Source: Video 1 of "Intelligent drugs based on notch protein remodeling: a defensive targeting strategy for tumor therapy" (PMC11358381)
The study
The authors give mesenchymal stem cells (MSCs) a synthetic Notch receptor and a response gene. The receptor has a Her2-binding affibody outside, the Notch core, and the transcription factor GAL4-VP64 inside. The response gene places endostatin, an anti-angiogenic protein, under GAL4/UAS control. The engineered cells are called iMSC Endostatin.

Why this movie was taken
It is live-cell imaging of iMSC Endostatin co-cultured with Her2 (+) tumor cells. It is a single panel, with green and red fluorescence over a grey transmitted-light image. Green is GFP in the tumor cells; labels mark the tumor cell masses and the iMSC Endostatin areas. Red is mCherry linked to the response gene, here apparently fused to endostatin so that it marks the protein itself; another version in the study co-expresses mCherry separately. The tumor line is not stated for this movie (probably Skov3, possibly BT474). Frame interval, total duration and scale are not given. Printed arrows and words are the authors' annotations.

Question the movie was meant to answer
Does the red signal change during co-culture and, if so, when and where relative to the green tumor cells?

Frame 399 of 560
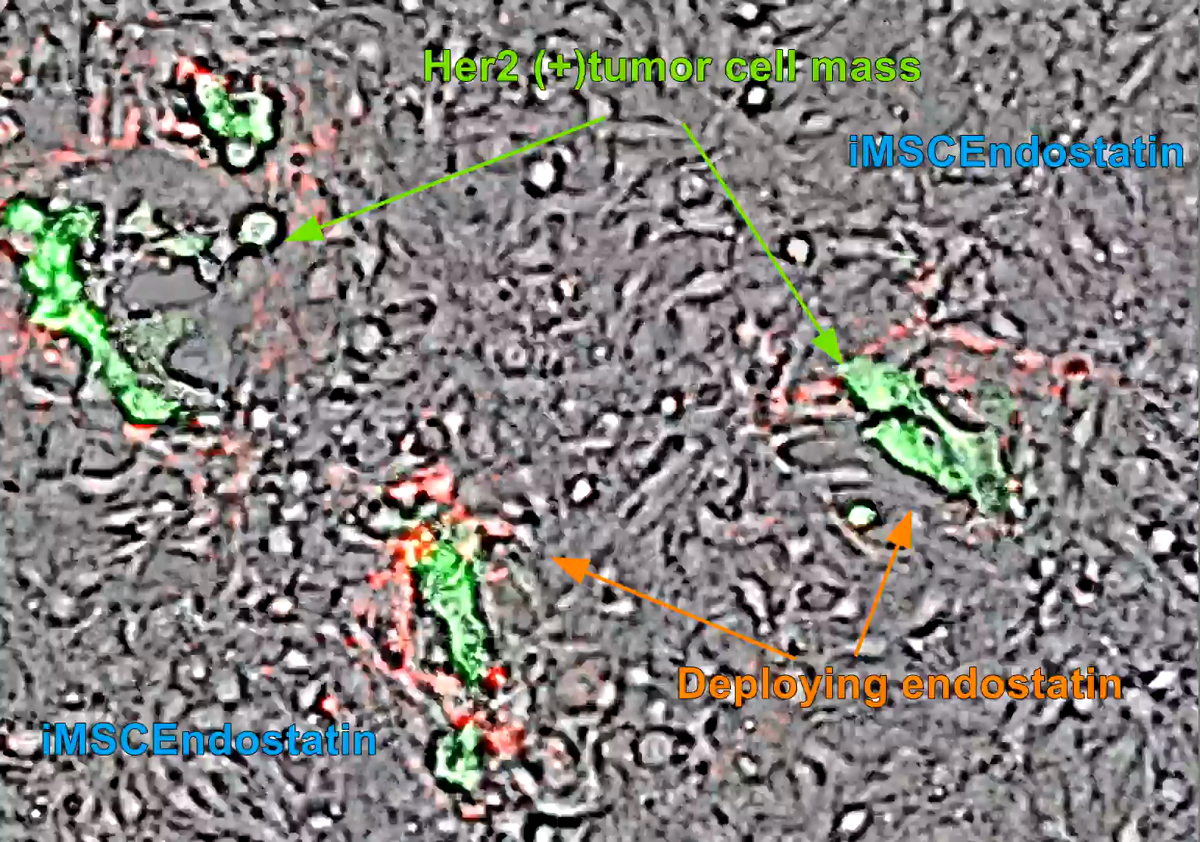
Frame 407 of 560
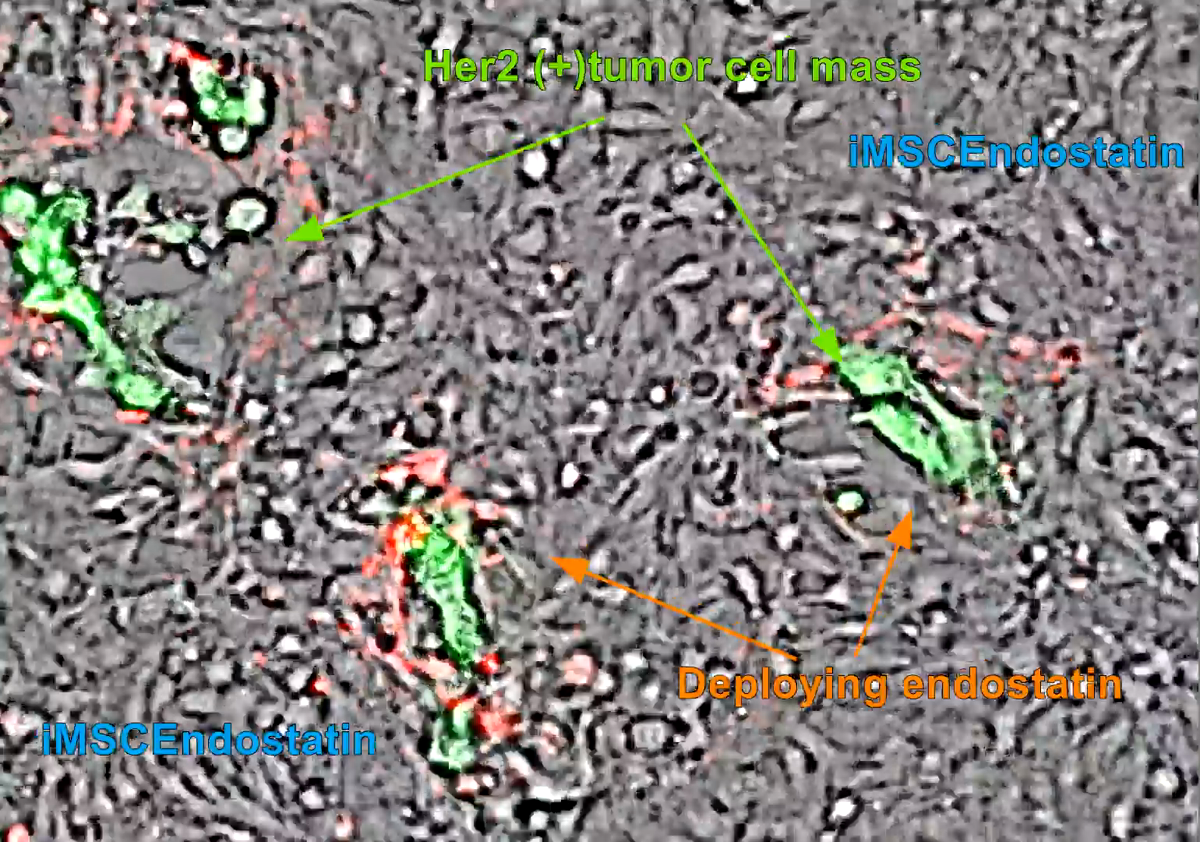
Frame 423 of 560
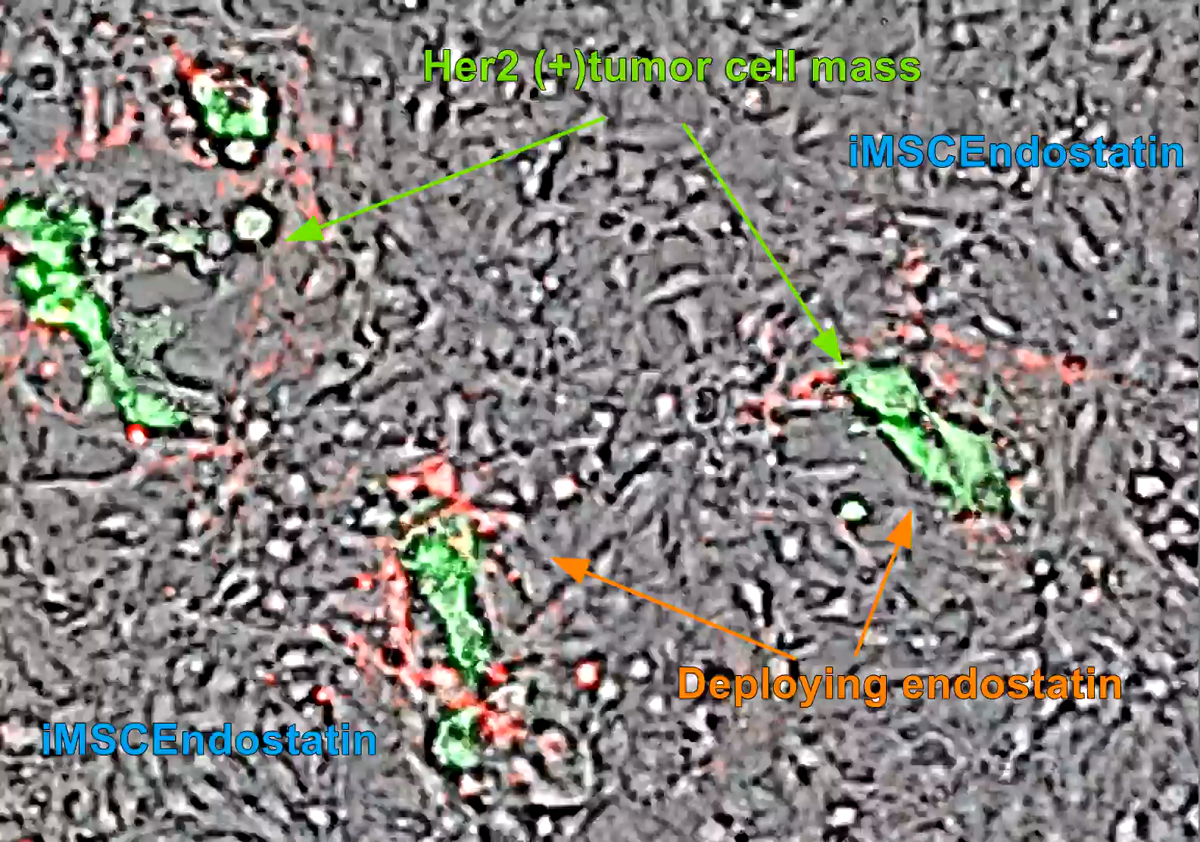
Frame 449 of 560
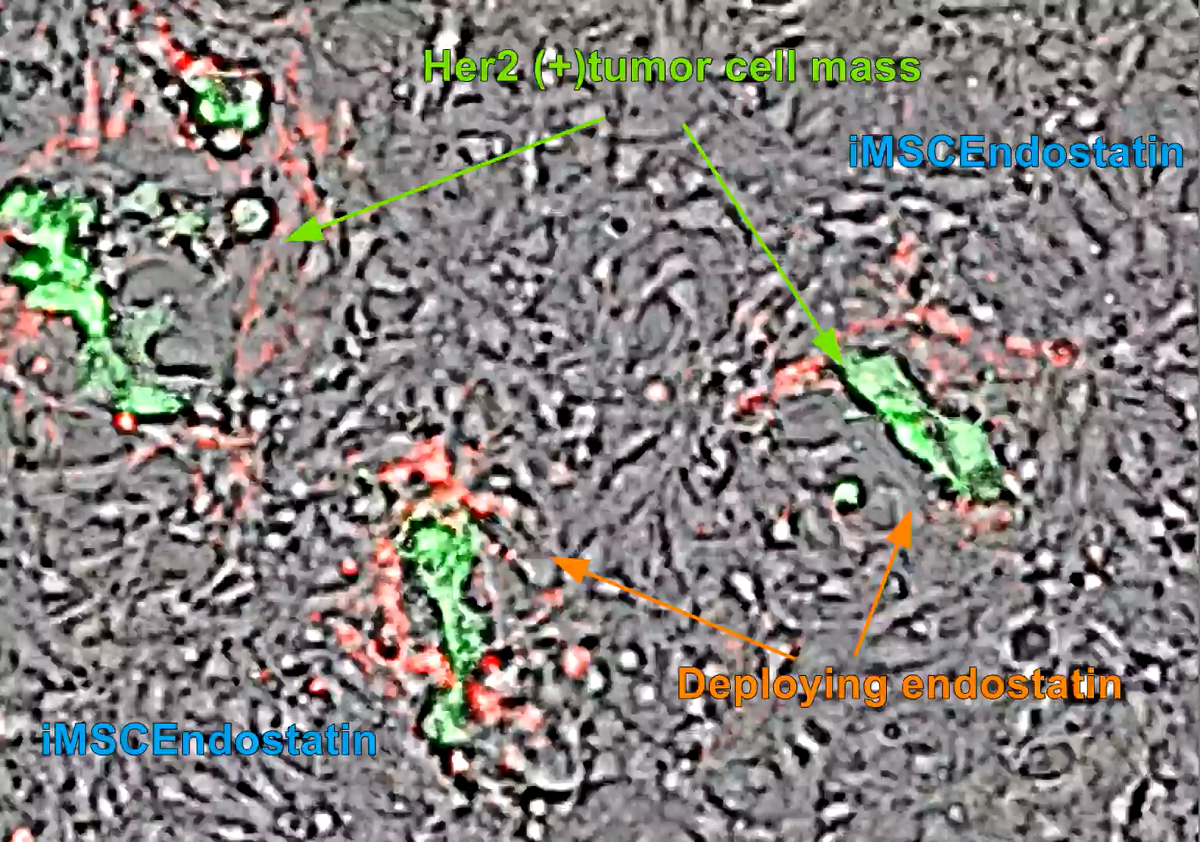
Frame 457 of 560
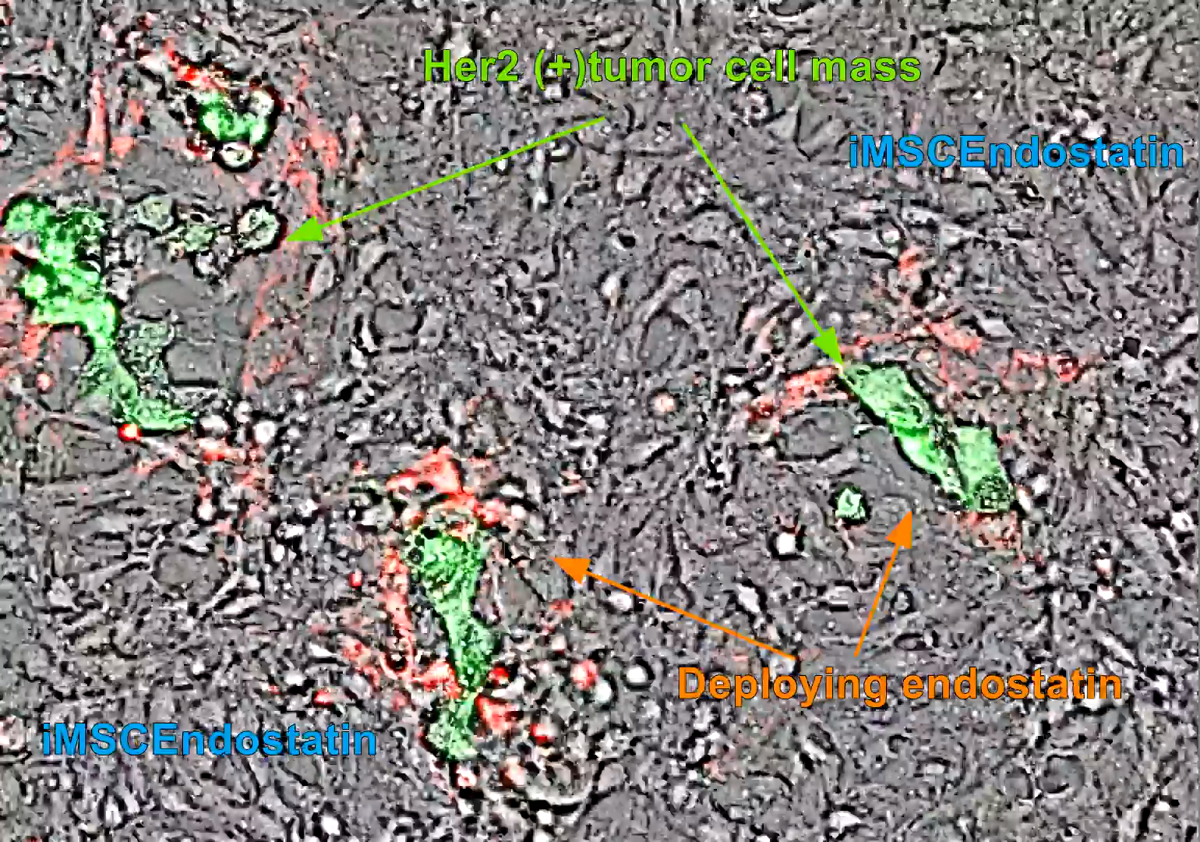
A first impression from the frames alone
Responding stem cells outline a smooth zone, not just the visible GFP edge, suggesting a hidden Her2-bearing surface. Seen: from about frame 399, mCherry-positive processes lengthen from the upper cluster past the round end cell and down toward the band's tip. They follow the outer margin of a smooth, almost textureless area, partly at a distance from bright GFP. By frames 533-549 a thin curved margin with faint GFP borders part of that area. Inference: very flat tumor lamellae, too thin to show strong GFP, may present Her2 there, so the synthetic Notch output would map tumor membrane that the GFP image misses. Alternatives are responders that migrated away from GFP-bright cells, stem cells aligning along a bare or matrix-coated gap, or fusion protein bound to matrix.

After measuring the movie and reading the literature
Red stem cells border ground tumour cells left
At one of three tumour masses, the smooth patch edged by glowing red stem cells is partly ground that visible green tumour cells covered and then left, so the red edge may reflect past tumour contact and does not require an invisible tumour surface.

The tests that would settle this could not be run: there is no Her2 or membrane label, no second movie, and single cells could not be followed through jitter and sharpening. Everything below concerns one mass, with two others as internal comparisons.

In this culture, engineered stem cells turn red after their receptor meets Her2 on green tumour cells. The first reader saw late red cells edging a smooth area away from bright green and proposed a flat tumour sheet there that GFP misses.

The picture is real. The area is smoother than all 500 random lawn placements, and red beside it rises strongly late. But it is two pockets, and the lower was covered by a visible green cell whose edge withdrew about 57 pixels, roughly 57 micrometres, between images 12 and 54; residual sideways drift was 7-8 pixels. The footprint explains only part: 53-57% of the smooth area lay under green early on, and the strip where red cells lie is smooth too.

Red also began before frame 399. A small spot recurs at the margin in 11 of 11 images from 14 to 24, unmatched in 65 windows of far lawn, though 5-6% of near-tumour windows match. Its amount is not above lawn strips (P=0.21). The late rise runs with that at other masses. So the simpler account is responders already near the tumour's edge, which the tumour then left. Persistent red after contact is measured in another synNotch system; here it is inferred.

Evidence for contact memory is mixed. At 45-90 pixels from present green, red is commoner where green was once nearer at 3 of 3 masses; at 25-45 pixels the left mass reverses. Far-vacated edges are red-poor at 2 of 3, and the bottom mass's vacated ground is not smooth.

A hidden sheet is not required. Zone colour overlaps the upper pocket within a field gradient, whereas weakly green cells are clearly detected, and the retreating cell has a sharp edge. A sheet below display threshold remains possible.

The paper shows this field in Fig. 5A, with an arrow near this margin, but the text read speaks only of deployment around tumours. The nearest opened work is SyNPL, PMC9270970. What is left is modest: red beside no green in such movies may record where tumour cells were, so it should not by itself be read as hidden Her2.

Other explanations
(1) Already activated MSCs moved or aligned along an open gap, about 22%. For: elongated red cells along the margin; a red process enters the zone at the end; early red amount is unremarkable. Against: the recurring early spot stays in place u14-u44 in 29 of 31 images, though it cannot be shown to be one cell. 
(2) Hidden thin Her2+ tumour lamella (first reader), about 9%. Needs Her2/membrane staining: cannot be run. For: late faint green arc; early zone-minus-lawn comparison was slightly greener (-1.3 to -2.9 v -3.4 to -7.2); display thresholds and compression could hide a thin sheet; the vacated strip outside the GFP edge is smooth. Against: zone G-B (-2.4 to +1.4 over u42-u66) overlaps the upper smooth pocket (-2.1 to 0) and sits on a field gradient, while weak chain cells read +16 to +20 by a closely related measure; the retreating cell has a sharp edge facing the zone. The upper pocket is not a certified cell-free control. 
(3) Her2 or matrix left on the ground, or reach by MSC protrusions, about 6%. For: ligand in decellularised matrix can drive synNotch (engineered fusions). Against: far-vacated edges red-poor at 2 of 3 masses. 
(4) Secreted endostatin-mCherry bound to matrix, about 2%. Against: red is cell-shaped, and vacated ground at the left mass is 2-4% red over u48-u62 (rising to 10% at u66). 
(5) Display or registration artefact, about 1%.

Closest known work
Nearest: PMC9270970 (SyNPL; opened). Same: contact-driven synNotch mCherry; the authors infer that mCherry keeps rising for a time after contact loss; signal is unchanged for about 8-12 h after transcription is blocked and reaches background by about 40-48 h; they say it marks cells that recently lost contact. Different: mouse ES cells, GFP ligand, tTA reporter, no retracting tumour footprint. Left as new: only a possible example in MSCs beside one retracting tumour mass, not proven. 
PMC11246427 (opened): synNotch responds to engineered ligand left in cell-deposited matrix; makes the residue rival possible, not shown here. 
PMC11358381 (source; opened): rings of red MSCs around Her2+ masses. 
Morsut 2016 receiver rings known only as cited in PMC9270970. Migrasome and cytoneme papers seen as listings only.

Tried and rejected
Residual green in the zone: first comparison looked greener than lawn; the upper smooth pocket overlaps and lawn grades across the field, so treated as field or codec gradient, not proof of absence. Kymograph hint of faint green ending at x about 240: G-max(R,B) is lowered by red in the lawn, so not used. Texture as a unique marker of the footprint: rejected. Early red amount as evidence that the margin responded first: rejected (P=0.21); only recurrence in place survives, and only against far lawn. Excess red at every vacated edge: rejected, 1 of 3 masses. Smooth ground after every retraction: rejected, 2 of 3. Green-edge value at u57 (231) is an outlier and ignored. Red near y300-345 after about frame 481 is contaminated by the printed label; that region was excluded or late images not used in the margin-specific counts.

